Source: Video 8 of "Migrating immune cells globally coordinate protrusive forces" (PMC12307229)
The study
The authors film mouse dendritic cells, derived from immortalized haematopoietic progenitors and matured with LPS, as they migrate through confining environments (collagen gels, microchannels, under agarose), and ask how the actin cytoskeleton is organised and used there.

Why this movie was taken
It accompanies experiments that perturb the small Rho GTPases Cdc42 and Rac1, regulators of actin, with low inhibitor doses. Wild-type cells move in 1.7 mg/ml collagen I gels, with the chemokine CCL19 laid over the gel to induce directed migration. Brightfield only, with no fluorescent marker. Four panels: DMSO control (top left); ZCL278, Cdc42 inhibitor, 10 µM (top right); ML141, Cdc42 inhibitor, 20 µM (bottom left); NSC23766, Rac1 inhibitor, 50 µM (bottom right). The movie opens with a title card. A clock in minutes is printed in each panel and reads 216 min at the end; the methods give 30 or 60 s between frames for such movies. Scale bar 100 µm.

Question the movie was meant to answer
How do dendritic cells move through collagen under each inhibitor compared with the DMSO control?

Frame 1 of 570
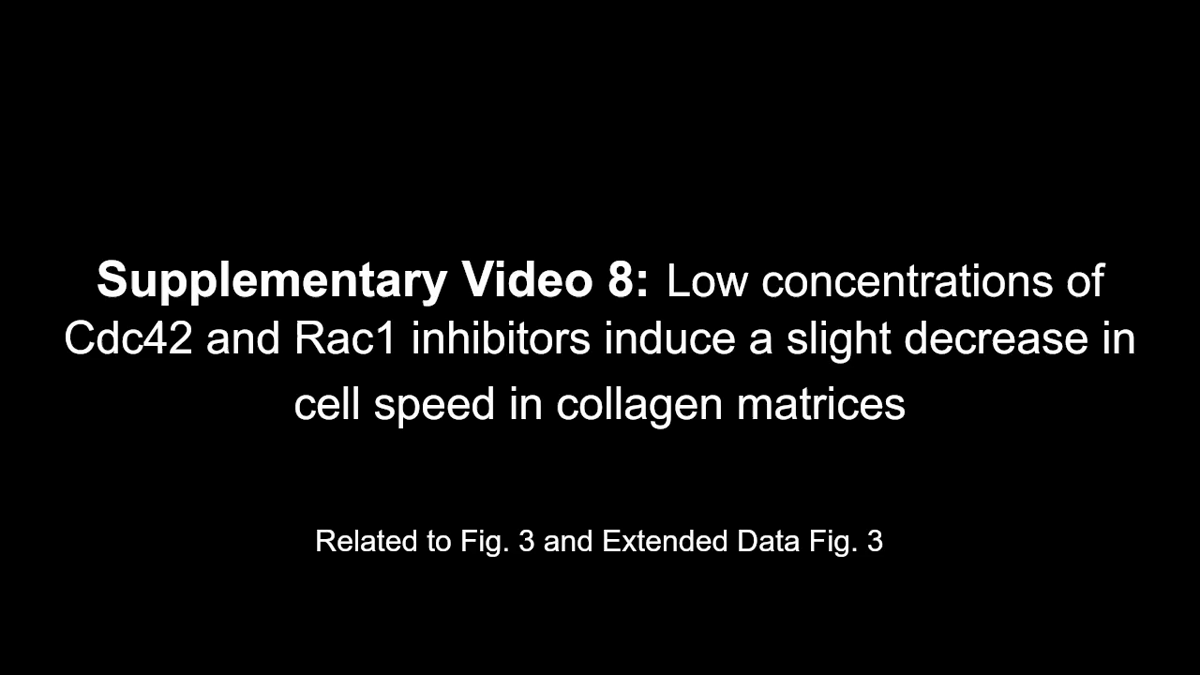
Mature dendritic cells carry antigen from tissue to lymph nodes, and LPS prepares them for this by raising CCR7, the receptor for CCL19. In a collagen gel, CCL19 laid on top should diffuse downward and bias migration towards the source. From other work, these cells move through such gels in an amoeboid way, needing little adhesion or matrix digestion: actin polymerises at the front, actomyosin contracts the rear, and the cell squeezes its nucleus through pores between fibres. Rac1 drives branched actin through WAVE and Arp2/3, producing broad protrusions. Cdc42 acts through WASp and other effectors, helping to keep one dominant front and, in dendritic cells, supporting a central actin pool that pushes against surrounding matrix. Strong loss of Cdc42 is known to make dendritic cells extend competing protrusions and become entangled.

The experiment asks what partial inhibition does. ZCL278 and ML141 both target Cdc42, so agreement between them would argue against off-target effects, while NSC23766 blocks Rac1 activation by some of its exchange factors.

No cells are visible yet, so their state cannot be judged. The opening card gives only the authors' conclusion, a slight slowing at low doses, which the DMSO comparison must now support.

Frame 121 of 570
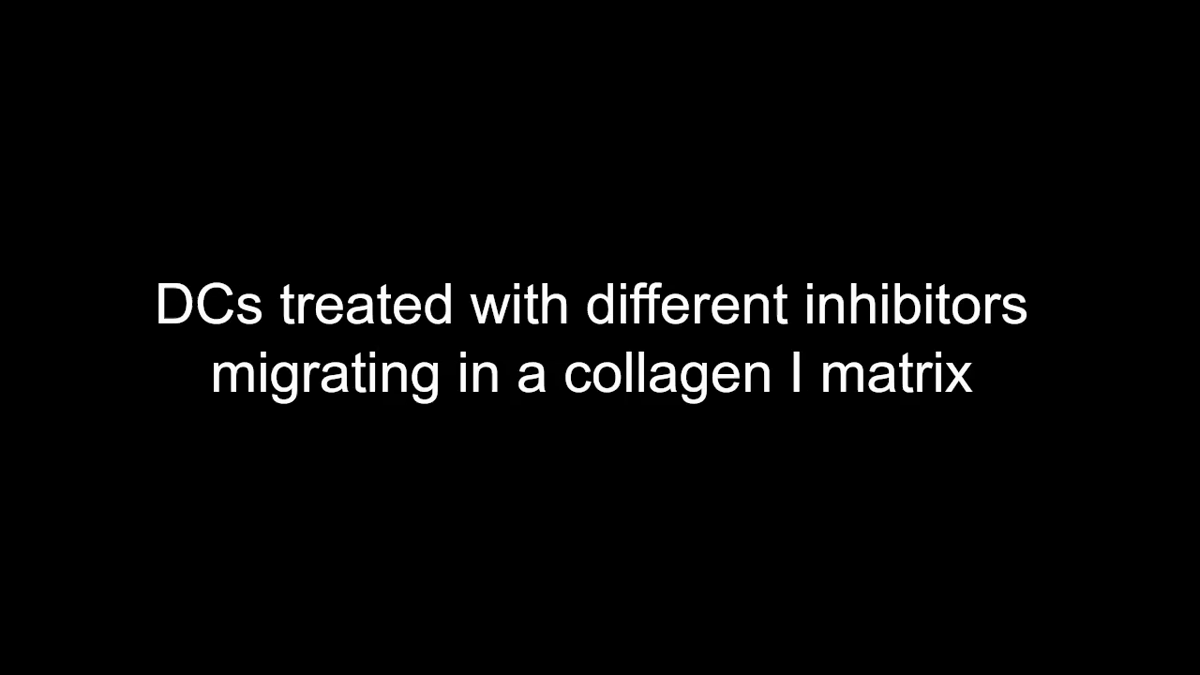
The dendritic cells have still not appeared: a second title card, naming inhibitor-treated cells in collagen I, has replaced the first, so no experimental time has passed and nothing can yet be said about how any cell moves.

What the card adds is the setting, and the setting matters for reading the drugs. A fibrillar gel lets a cell choose among pores, so losing some Cdc42 or Rac1 activity could slow it in different ways: weaker protrusion at the front, longer hesitation where paths branch, or difficulty opening a tight pore for the nucleus. Those would look different in brightfield, as steady but slower travel, as several competing protrusions, or as a cell body held back behind an advanced front. Once cells are visible, these are the behaviours to compare with DMSO, alongside the fraction of cells that move at all.

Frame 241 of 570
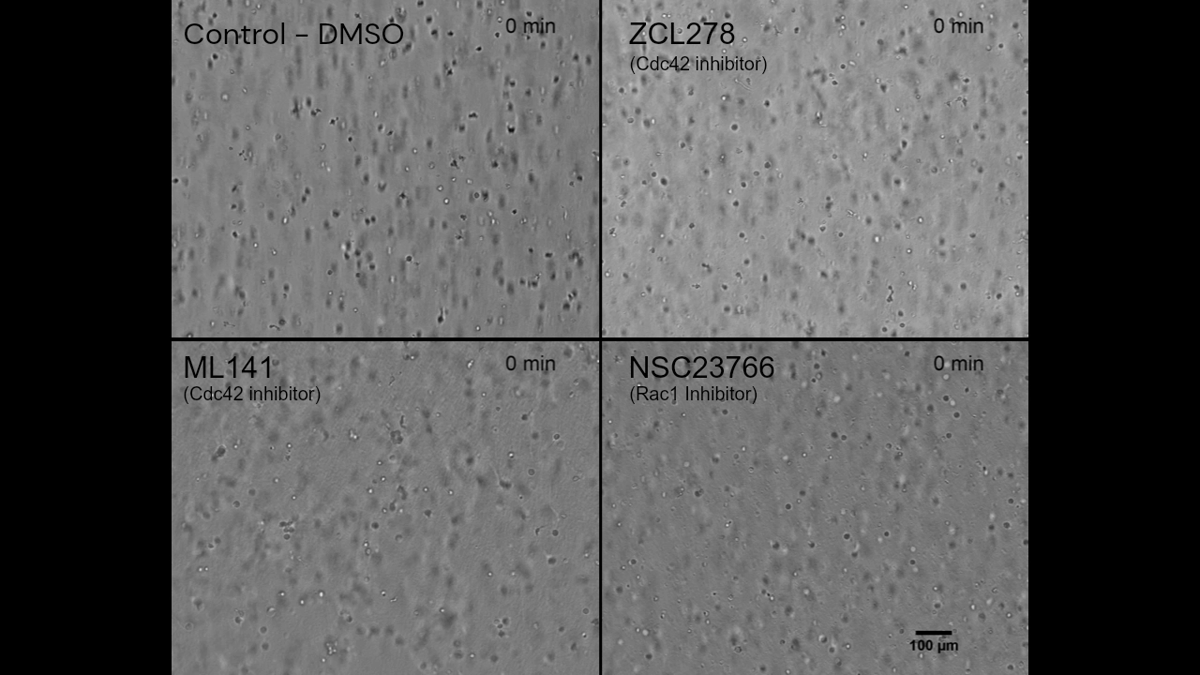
The dendritic cells are now visible at 0 min, scattered singly or in small groups through the depth of the collagen in all four conditions, so many lie out of focus. Most sharply focused cells are compact and roundish, especially with NSC23766, while a few in ZCL278 are irregular or drawn out, with short extensions. Compact cells probably have not yet established a strong front and rear, either because they were only recently embedded or because CCL19 is still diffusing into the gel. Thin protrusions could also be missed at this magnification.

The DMSO cells look more elongated along one axis, but out-of-focus cells share that stretch, so it is probably partly optical rather than evidence of better polarity. Cells are present in similar broad distributions in every panel, but one time point cannot show speed, direction or a drug effect. Displacement from these starting positions will be the useful test.

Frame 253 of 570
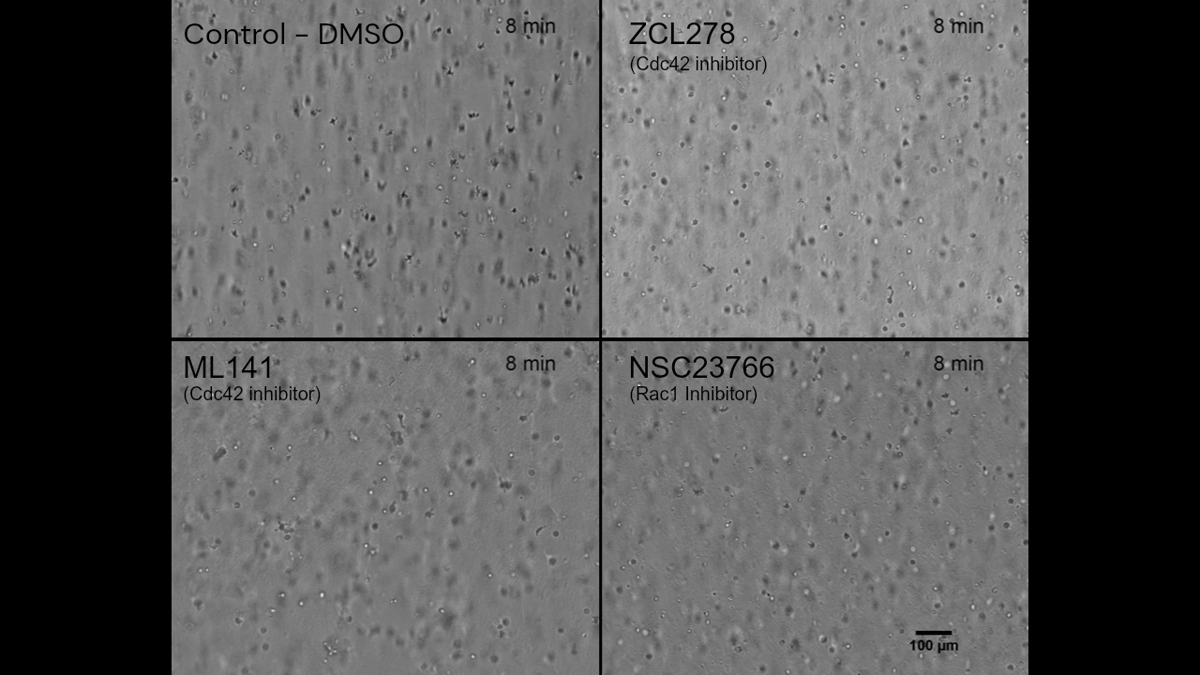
The dendritic cells are mostly still at the stage of extending protrusions rather than travelling. Over 8 min nearly all recognisable cells in all four panels stay within about a cell length of where they began: the typical net shift is only about 4 µm in DMSO, about 3 µm in ZCL278 and ML141, and almost nothing in NSC23766. Mature dendritic cells in other collagen gels typically move a few µm per minute, so most here are not yet migrating persistently.

Shape changes come first in some cells. Several DMSO cells become more irregular or angular, and a few cells in ZCL278 and ML141 look drawn out or branched, so partial Cdc42 inhibition has not abolished protrusion. Actin polymerisation is presumably probing nearby pores before one front wins and the rear contracts. Most sharply focused NSC23766 cells remain round, which would fit weaker Rac1-driven protrusion, but they started rounder and could simply be polarising later.

DMSO cells lean slightly towards one side of the field, by about 3 µm on average where fixed bodies shift by about 1 µm, which may be a first trace of direction. ZCL278 cells show no shared heading, and the small shift in ML141 involves the whole field, so it is not migration. Diffusion-fed CCL19 gradients in collagen need at least 30 min to stabilise (PMC9395945), so a weak early response is expected.

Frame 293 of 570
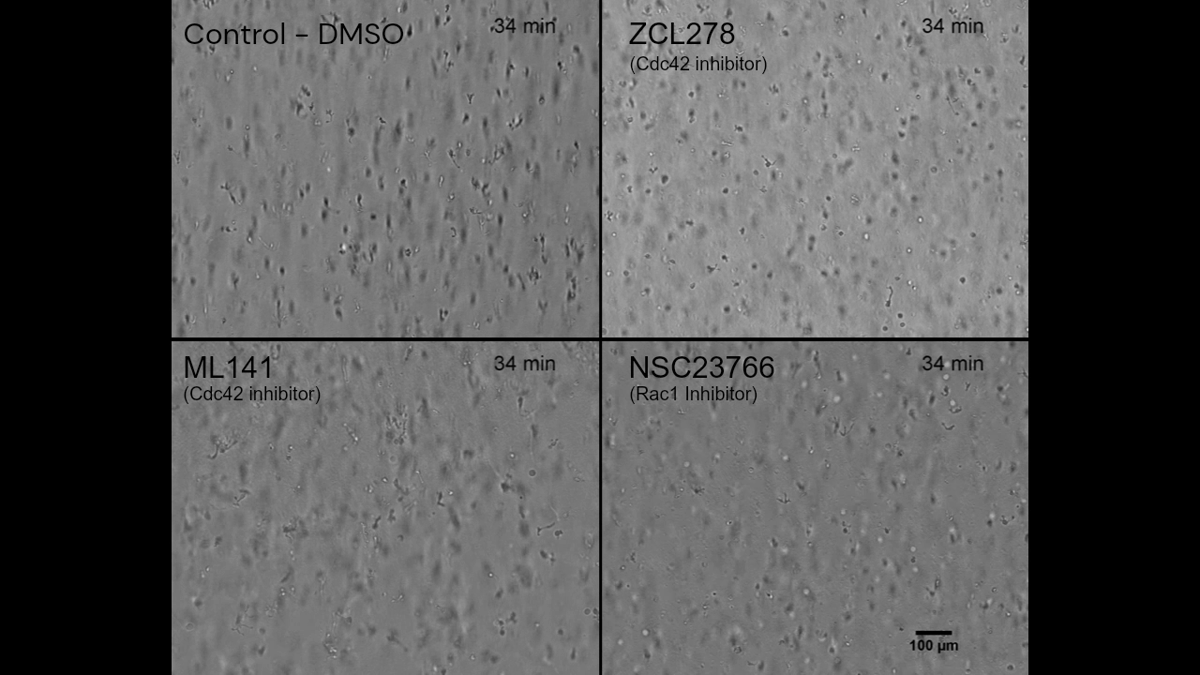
The dendritic cells are now polarising in all four conditions, mostly by changing shape before travelling far. Between 8 and 34 min, more cells trade compact outlines for drawn-out, angular or forked ones, gradually rather than in one burst. Forked cells appear in DMSO too, so branching alone is not a sign of Cdc42 loss: a normal cell probably also sends actin-driven arms into several pores before keeping one. In ML141, cells within loose groups look especially ramified, and one cell near the side of the field stretches into a long forked shape with little net displacement, which could be slow resolution of competing fronts.

Several NSC23766 cells are now elongated or hooked, which weakens my earlier suggestion of a protrusion defect and favours later polarisation or incomplete Rac1 inhibition. Many ZCL278 cells remain round, although some have extended.

Control cells are the first to travel together. DMSO cells drift towards one side of the field at an average of about 0.8 µm/min, and essentially every one that has clearly moved has gone that way, while fixed bodies stay within a few µm. That is probably the start of the CCL19 response. ZCL278 and ML141 cells that move still scatter in all directions, and fewer than one in ten NSC23766 cells has gone more than 15 µm in 20 min.

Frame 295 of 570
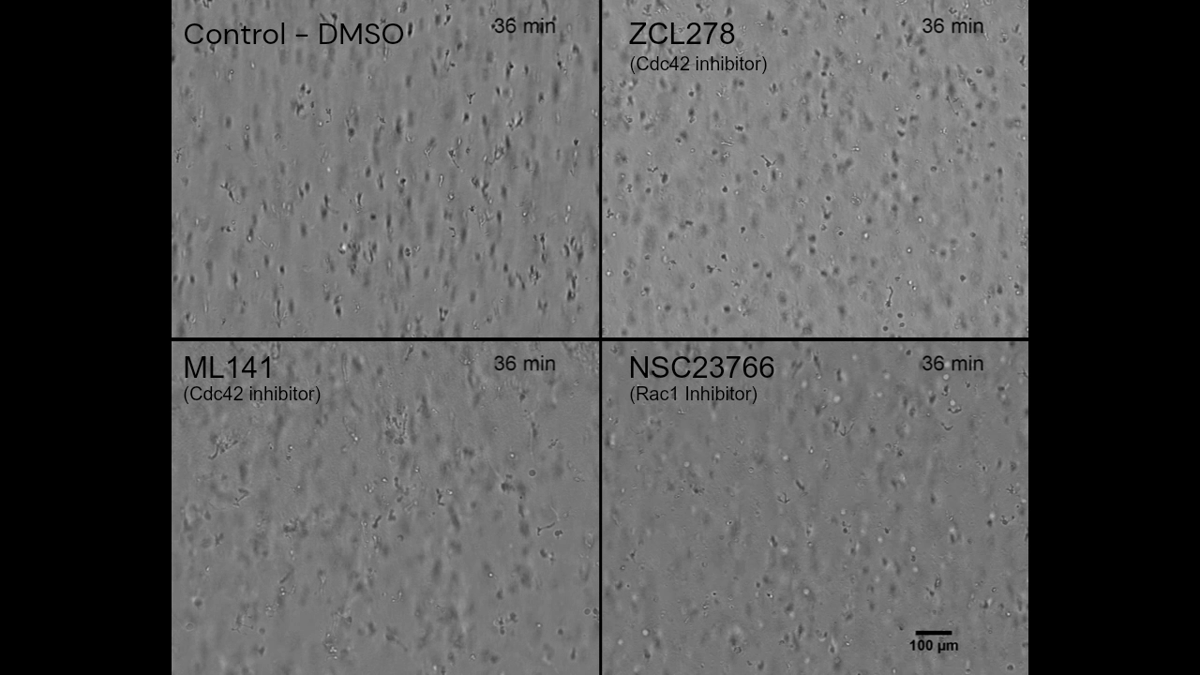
The dendritic cells show no clear change in behaviour over these 2 min: in all four conditions, recognisable cells keep nearly the same outlines and shift by only a few µm. DMSO cells still edge, by about 3 µm on average, towards the side they were already heading for; ZCL278, ML141 and NSC23766 cells average about 1 µm or less in that direction. The interval is too short to call any drug-treated cell stalled.

It does show that some extended shapes last for minutes. The forked and drawn-out cells in ZCL278 and the long forked cell in ML141 keep their arms while their bodies barely shift, and several hooked NSC23766 cells also hold their form. These arms are probably lodged in pores, in cells where no front is yet strong enough for the rear to contract and pull the body through. Irregular DMSO cells persist too, so holding an arm cannot be assigned to Cdc42 or Rac1 inhibition.

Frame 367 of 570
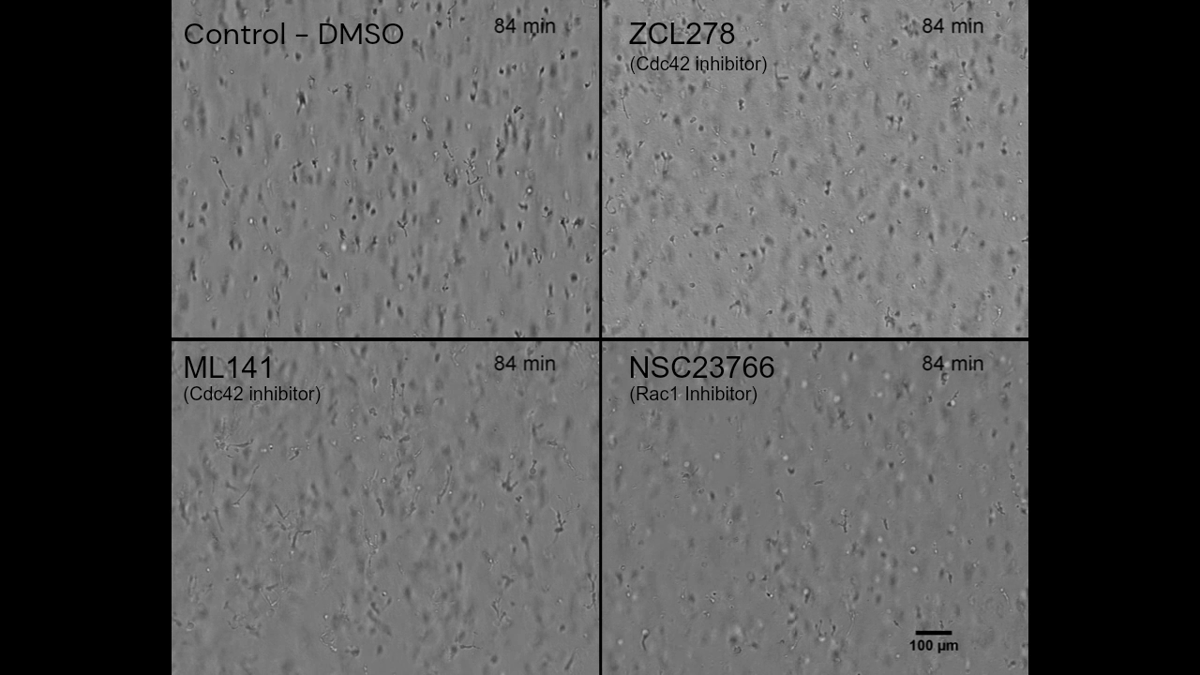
The dendritic cells are now migrating directionally: between 36 and 84 min, nine in ten or more of the cells that clearly move, in every condition, head for the same side of the field. Fixed bodies beside them stay put, so cells move through the gel rather than the gel drifting. CCR7 is probably now reading an established CCL19 gradient, since such gradients in collagen take at least 30 min to stabilise (PMC9395945), though the gradient itself is not visible here.

The conditions now separate. Typical net speed over 20 min is about 1.3 µm/min in DMSO, 0.9 in ZCL278, 0.8 in ML141 and 0.3 in NSC23766. About three quarters of DMSO cells travel more than 15 µm in 20 min, about half in the two Cdc42 inhibitors and under a third with the Rac1 inhibitor. Steering survives; what falls is how many cells travel and how fast.

In DMSO the loose central group thins out, and one cell draws into a long, thin form, probably with its rear still caught in a pore. The tight ramified ML141 group fans out, its arms reaching mostly along the common heading, and has largely dispersed, so those arms were not permanently trapped. Long, forked cells still look widespread there, consistent with slower selection of one front, while many NSC23766 cells are bent or extended and some stay round.

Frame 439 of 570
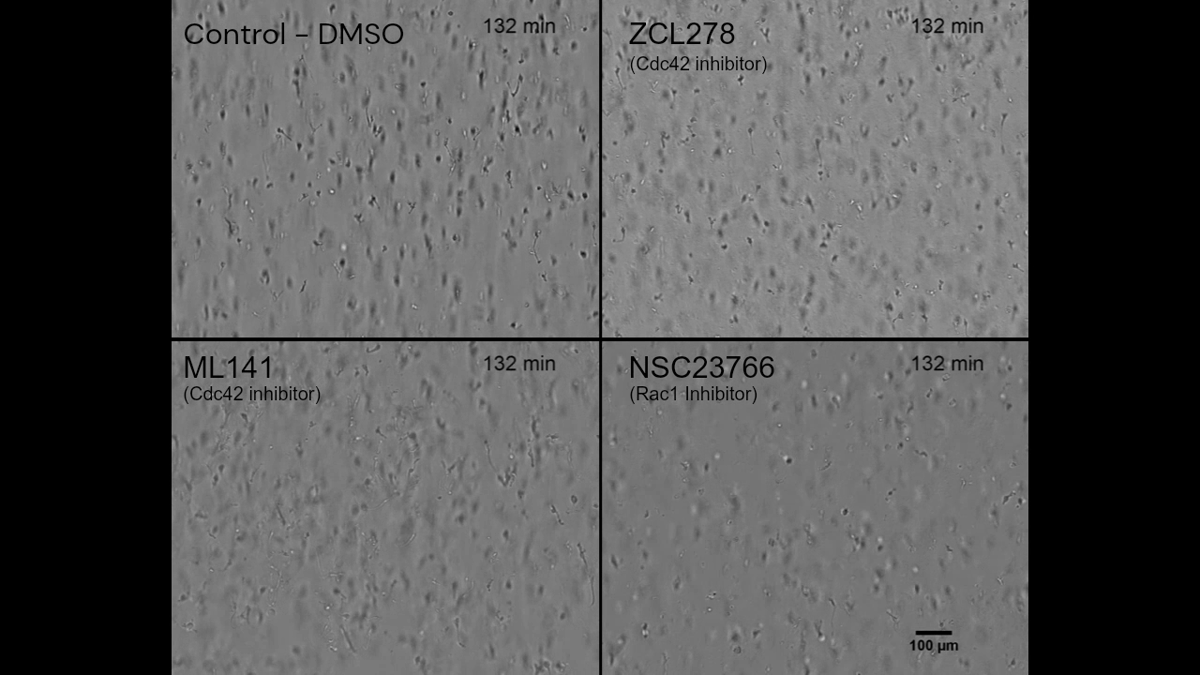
The dendritic cells keep migrating up their shared heading in all four conditions, with nearly all clearly moving cells going the same way. Typical net speed has risen to about 1.7 µm/min in DMSO and 1.2 in ZCL278, but stays near 0.7 in ML141 and 0.4 in NSC23766. About four in five DMSO cells cover more than 15 µm in 20 min, against half or fewer in the last two. The lower DMSO field has lost roughly a quarter of its cells since the start while the leading side has filled, as a population moving towards CCL19 should.

Control cells also show how hesitation can end. One holds a V shape in nearly the same place from 108 to 124 min, then is gone by 132 min. It probably kept two fronts in different pores until one won and the rear retracted, although it may have left focus. Another DMSO cell keeps a long, forked form from 116 to 132 min. Slow resolution of competing arms is therefore part of normal migration here, which weakens my reading of ML141's forked cells as a Cdc42 effect.

NSC23766 still includes compact cells, and fewer are discernible than at 84 min. They may be leaving the imaged depth or deteriorating.

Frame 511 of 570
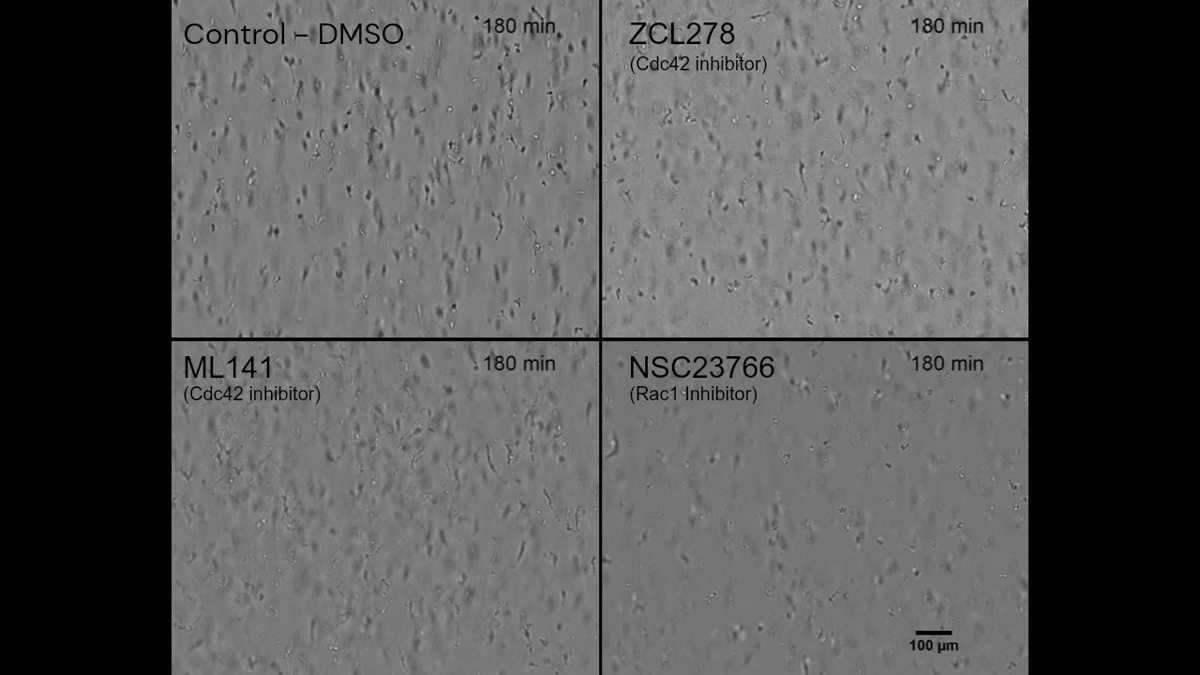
The dendritic cells continue to migrate together in every condition, and the Cdc42-inhibited cells are catching up. Between 132 and 180 min typical net speed is about 1.8 µm/min in DMSO, 1.4 in ZCL278, 1.1 in ML141 and 0.5 in NSC23766, again with nearly all moving cells on the same heading. Partial Cdc42 inhibition thus seems to delay and slow travel without abolishing protrusion or steering; with lower Rac1 activity most cells still fail to cover 15 µm in 20 min.

Control cells combine this travel with long local pauses. A pale, many-armed cell or small cluster stays near one site from about 156 min, and a thin, drawn-out form persists lower in the gel. The first is probably competing fronts and the second a body or rear held in tight pores, though successive cells following one path could look similar. A bright, round body in the lower DMSO field, fixed until about 156 min, is then gone, so such bodies are not permanent landmarks.

In ZCL278 several cells are now sinuous or branched, so my contrast with ML141, where long and forked cells remain common, is weaker than I suggested. NSC23766 cells include compact and bent forms, and the field keeps thinning.

